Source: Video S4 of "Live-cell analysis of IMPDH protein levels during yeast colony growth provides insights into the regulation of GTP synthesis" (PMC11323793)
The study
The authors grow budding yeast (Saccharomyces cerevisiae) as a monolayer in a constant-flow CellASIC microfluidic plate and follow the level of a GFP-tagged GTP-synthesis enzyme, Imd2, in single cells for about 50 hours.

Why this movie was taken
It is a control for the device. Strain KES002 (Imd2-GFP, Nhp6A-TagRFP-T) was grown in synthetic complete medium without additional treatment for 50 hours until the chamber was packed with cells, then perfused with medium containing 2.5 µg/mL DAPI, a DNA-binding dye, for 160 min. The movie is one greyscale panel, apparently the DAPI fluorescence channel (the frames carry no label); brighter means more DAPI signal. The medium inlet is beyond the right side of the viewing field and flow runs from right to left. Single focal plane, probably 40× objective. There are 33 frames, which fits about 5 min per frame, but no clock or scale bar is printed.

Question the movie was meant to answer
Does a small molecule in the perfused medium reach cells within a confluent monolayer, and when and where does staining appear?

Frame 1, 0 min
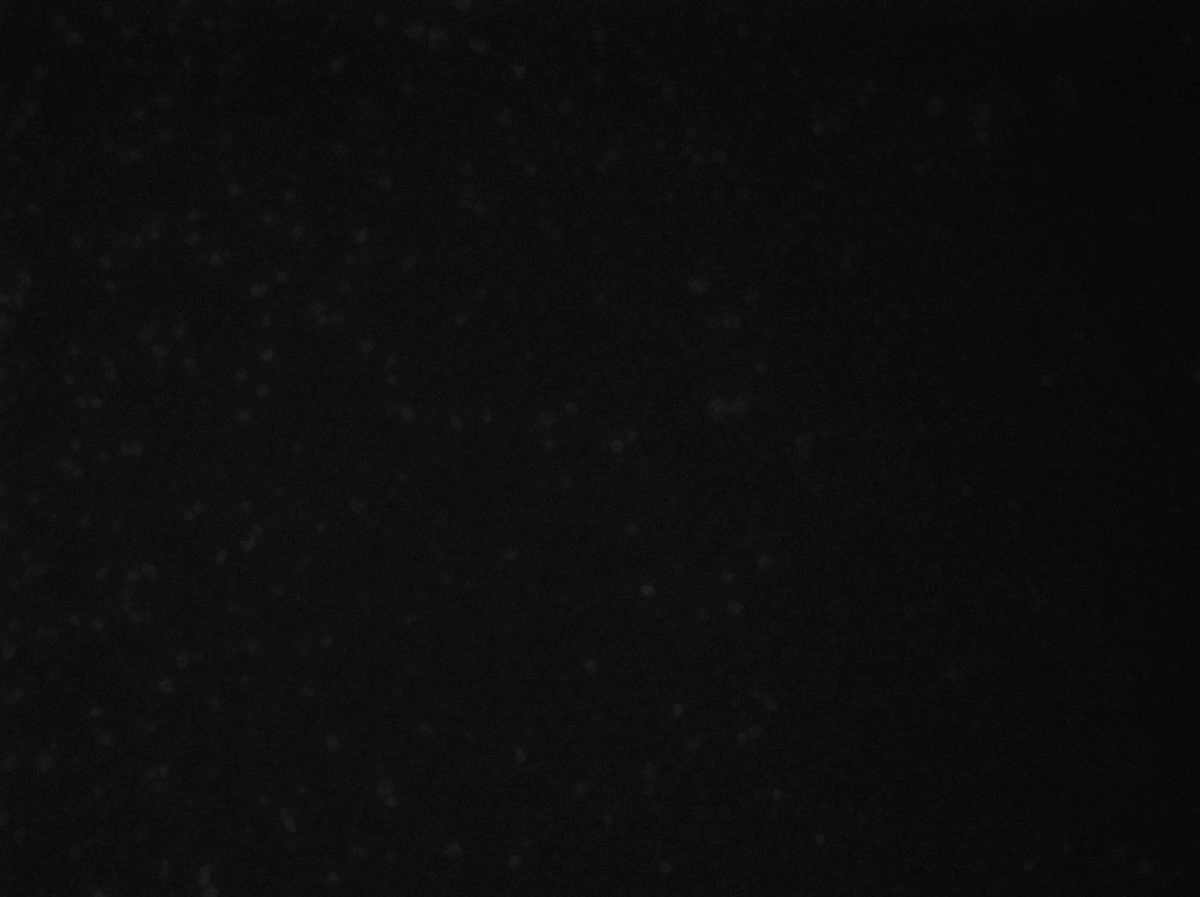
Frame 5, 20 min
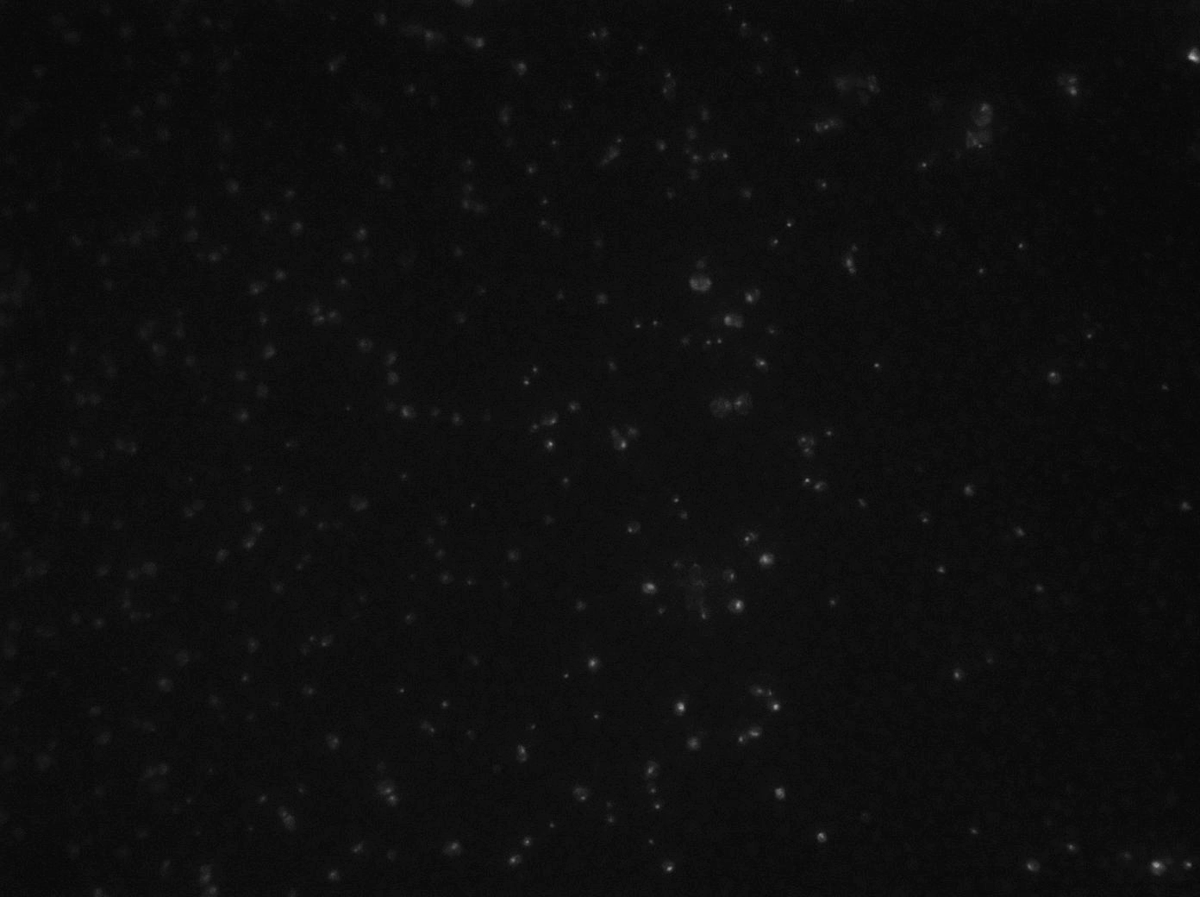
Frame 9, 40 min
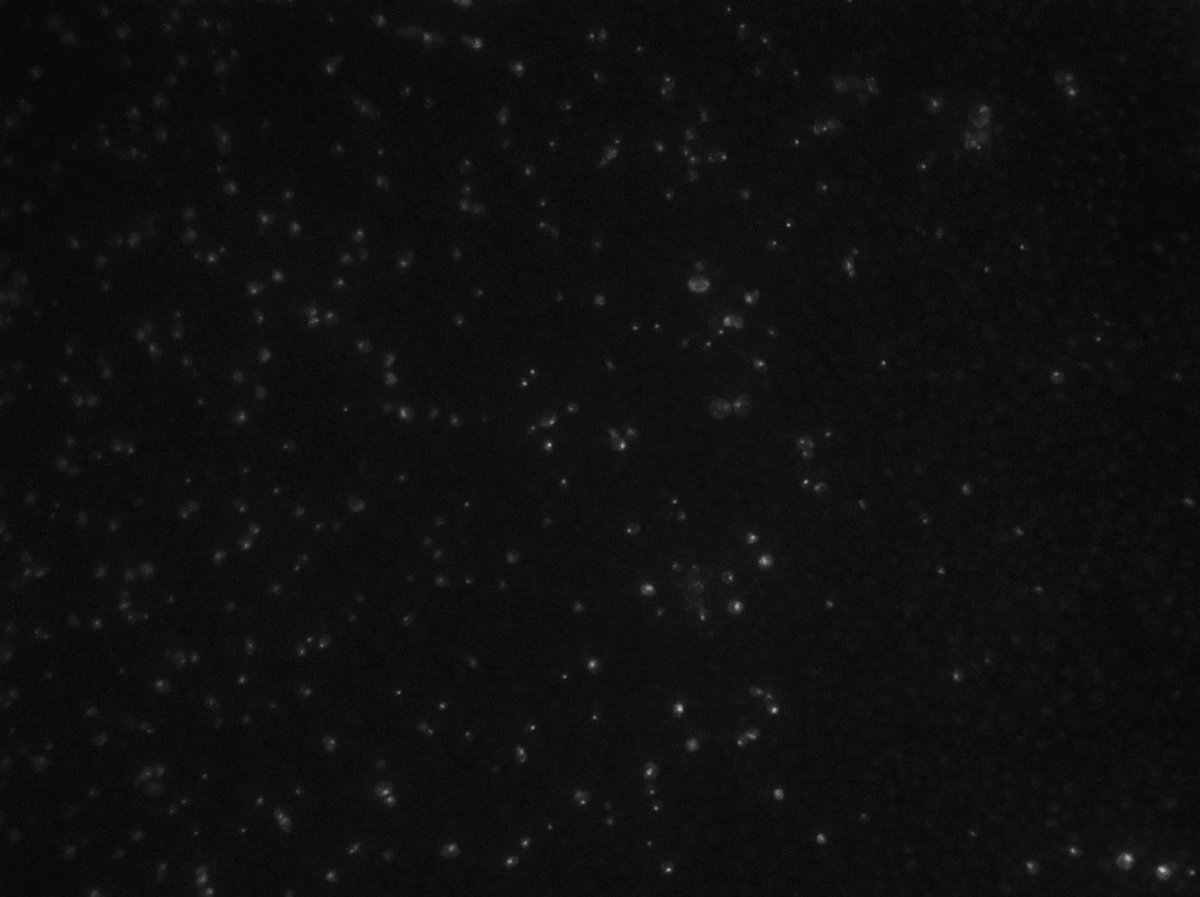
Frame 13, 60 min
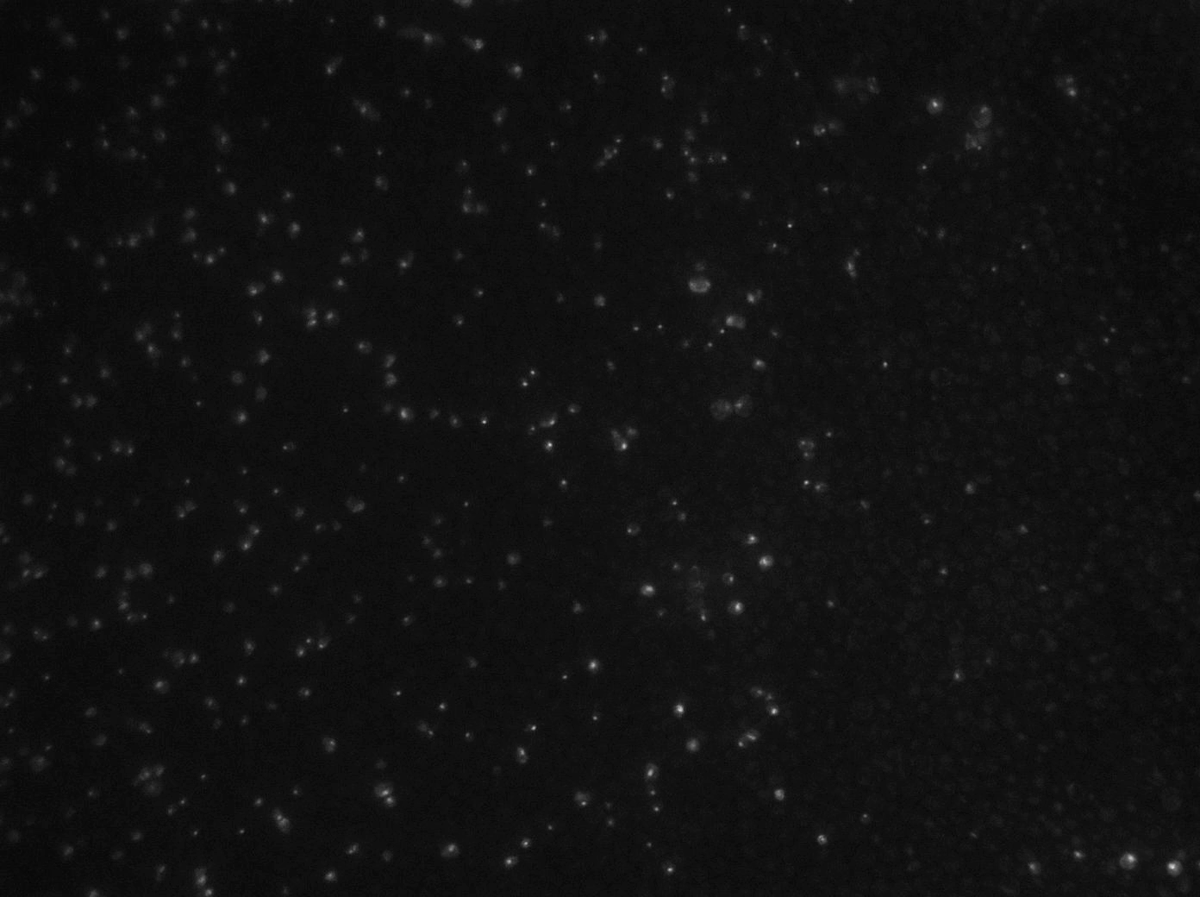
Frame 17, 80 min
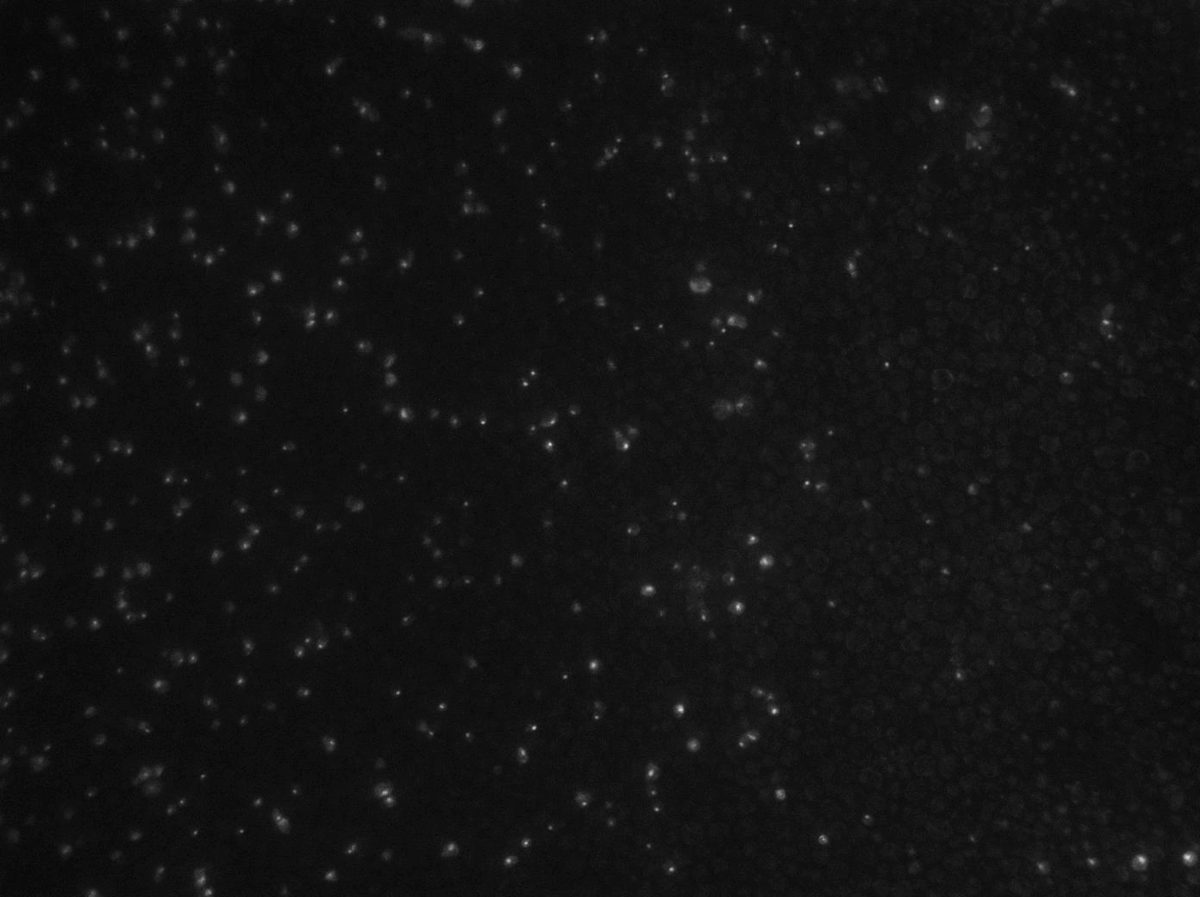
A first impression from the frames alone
The edge of the permeable-cell zone lies near the line where the layer does not move. Seen: readily stained cells are dense downstream, sparse near the inlet, and include a bright band near mid-field. Cells there barely move, while inlet-side cells move upstream and those farthest downstream edge slightly downstream. Inference: growth may sort the dead. Inlet-side growth could carry failed cells out past the inlet and dilute them with new cells, while failed cells in the stagnant zone stay. The gradient would then reflect clearance as well as nutrient-dependent death. This alternative to simple starvation is missing from the notes. Uneven illumination could exaggerate the bright band.

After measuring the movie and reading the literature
Dead yeast edge misses the layer's still line
In packed yeast layers fed from one side, dead-looking cells first build up far from the food, probably because more appear there, and the edge of that zone did not keep step with the line where the layer stands still in any of three chambers, although growth does carry some dead cells away.

The weak points come first. Chamber reversal and different chamber lengths cannot be tested here. In the last eight hours measured, evenly scattered death plus the existing stock and the observed motion reproduces the pattern in 3 of 3 chambers. So the first reader's clearance idea cannot be dismissed, and I withdraw my earlier statement that local death is the main cause throughout.

The picture itself is sound. In Video S4 dye-bright cells are dense toward the outlet and drop from 32 to 17 per 100 px near x=800. The layer parts about a still line at x of about 550-680. The bright mid-field cells were bright in RFP before dye arrived.

Video S5 is the same chamber beforehand. The edge of the bright-cell zone there moved inletward, x=437 to 712, 762 and 787, as the still line crept outletward, 719 to 659. The S1 and S2 edges are rougher, yet over the last three windows the edge moved inletward in 3 of 3 chambers while the line moved outletward in two and stayed in one. Their nearness in S4 is best read as a moment in passing. The line is where the layer separates, so it is not a trap; staying there is only slower to dilute.

Two stages fit best. Early, roughly 35-42 h, new bright cells arose more often in the outlet third in 3 of 3 chambers (2.6, 3.8 and 6.2 times), beyond every simulated uniform case. Mass balance agrees clearly in S1, moderately in S5 and not in S2, where many tracks broke. Later, roughly 42-50 h, the ratio is within the uniform range in 2 of 3; S1 remains biased. Motion matters as well: births without motion overshoot the outlet numbers about twofold.

Seen are counts, motion and the order of appearance. That RFP-bright cells are dead follows the authors' inference. Untested is the reason outlet cells fail: scarce nutrient, waste or age would serve. Death per living cell is also untested, because automated cell counts were crude.

The paper already gives the gradient, its nutrient reading, the blowout (Fig. S3), fewer bright cells with MPA (Fig. S5) and, for MPA cells, the zero line (Fig. S7). It does not compare that line with dead cells in what I read. The nearest outside work I opened, PMC6624017, has growth-driven expulsion from yeast monolayers without, in the passages read, dead cells. What remains new is a modest caution for three chambers: where dead cells sit blends where they arose with where growth carried them.

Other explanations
(1) Clearance alone with uniform death from the start (about 15%): early birth ratios oppose it in 3 of 3, mass forecast clearly in 1 of 3 (S1), moderately in S5, not in S2. Uniform births started at frame 51 end at 0.73 (S5) and 0.99 (S1) of the outlet density at the inlet edge, observed 0.20 and 0.14; with frame-67 stock 0.55 and 0.82, and with tripled rightward speed 0.33 and 0.70. (2) Persistent local death with negligible clearance (about 15%): measured births with no motion overshoot outlet numbers (113 against 56 in S5, 82 against 47 in S1), so export or loss of brightness is needed; S1 late births stay biased. (3) Fading or lysis of bright cells removes them (about 10%, can coexist): interior track losses are common, but tracking breaks cannot be told from fading. (4) Illumination or dye arrival: rejected for numbers and bright band, since RFP shows both before DAPI; dye arrival can explain early inlet-side lighting. (5) Old cells stuck at the still line make the bright band: weak; the 30 brightest are seen for 12.5 h against 10.5 h, rho 0.24 (S5), and in S1 the brightest lie at x 500-900, not at its line near 430. For it: in S5 the band does sit near the line. (6) The 20 h blowout in this chamber set the pattern: S1 and S2 have the gradient, and the paper calls the blowout unique to replicate A.

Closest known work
Nearest: PMC11323793 (source; opened in passages and figures): same chamber, outlet-heavy dead cells, movement plot with zero line under MPA; no budget of dead cells. PMC6624017 (eLife 2019, opened in passages): yeast monolayers in dead-end chambers, growth near the opening expels cells and deep cells stop; dead cells not treated in passages returned. PMC10718426 (opened in passages): open-microchannel model, cells starting near the centre are most likely retained; concerns competing lineages. PMC12271256 (opened in passages): nutrient-dependent death patterns in colony biofilm models; dead cells diffuse, no growth-driven export in passages read. Left as new: only the measurement that the dead-cell edge and still line part company in three chambers, and the rough split of appearance and export over time.

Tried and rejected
Whole-window birth ratios of my first report (2.4 in S5, 3.2 in S1) hid the early-late difference and relied on a smoother velocity fit too slow at the inlet edge; replaced by checks. The flux balance is consistent early but its late-window sources are within error of flat in S5. Fourier spacing of cells returned texture (15 px), discarded. Automated DIC cell counts are roughly flat (186-213 per 200 px) but miss many cells, so death per living cell is untested. PIV failed beyond x=1100 in S5, so the inlet speed was extrapolated and varied by x1 and x1.6. Simulated uniform births give a median ratio of 0.95-1.16, so tracking bias is small in the simulation, which does not copy real fading or dense overlap.

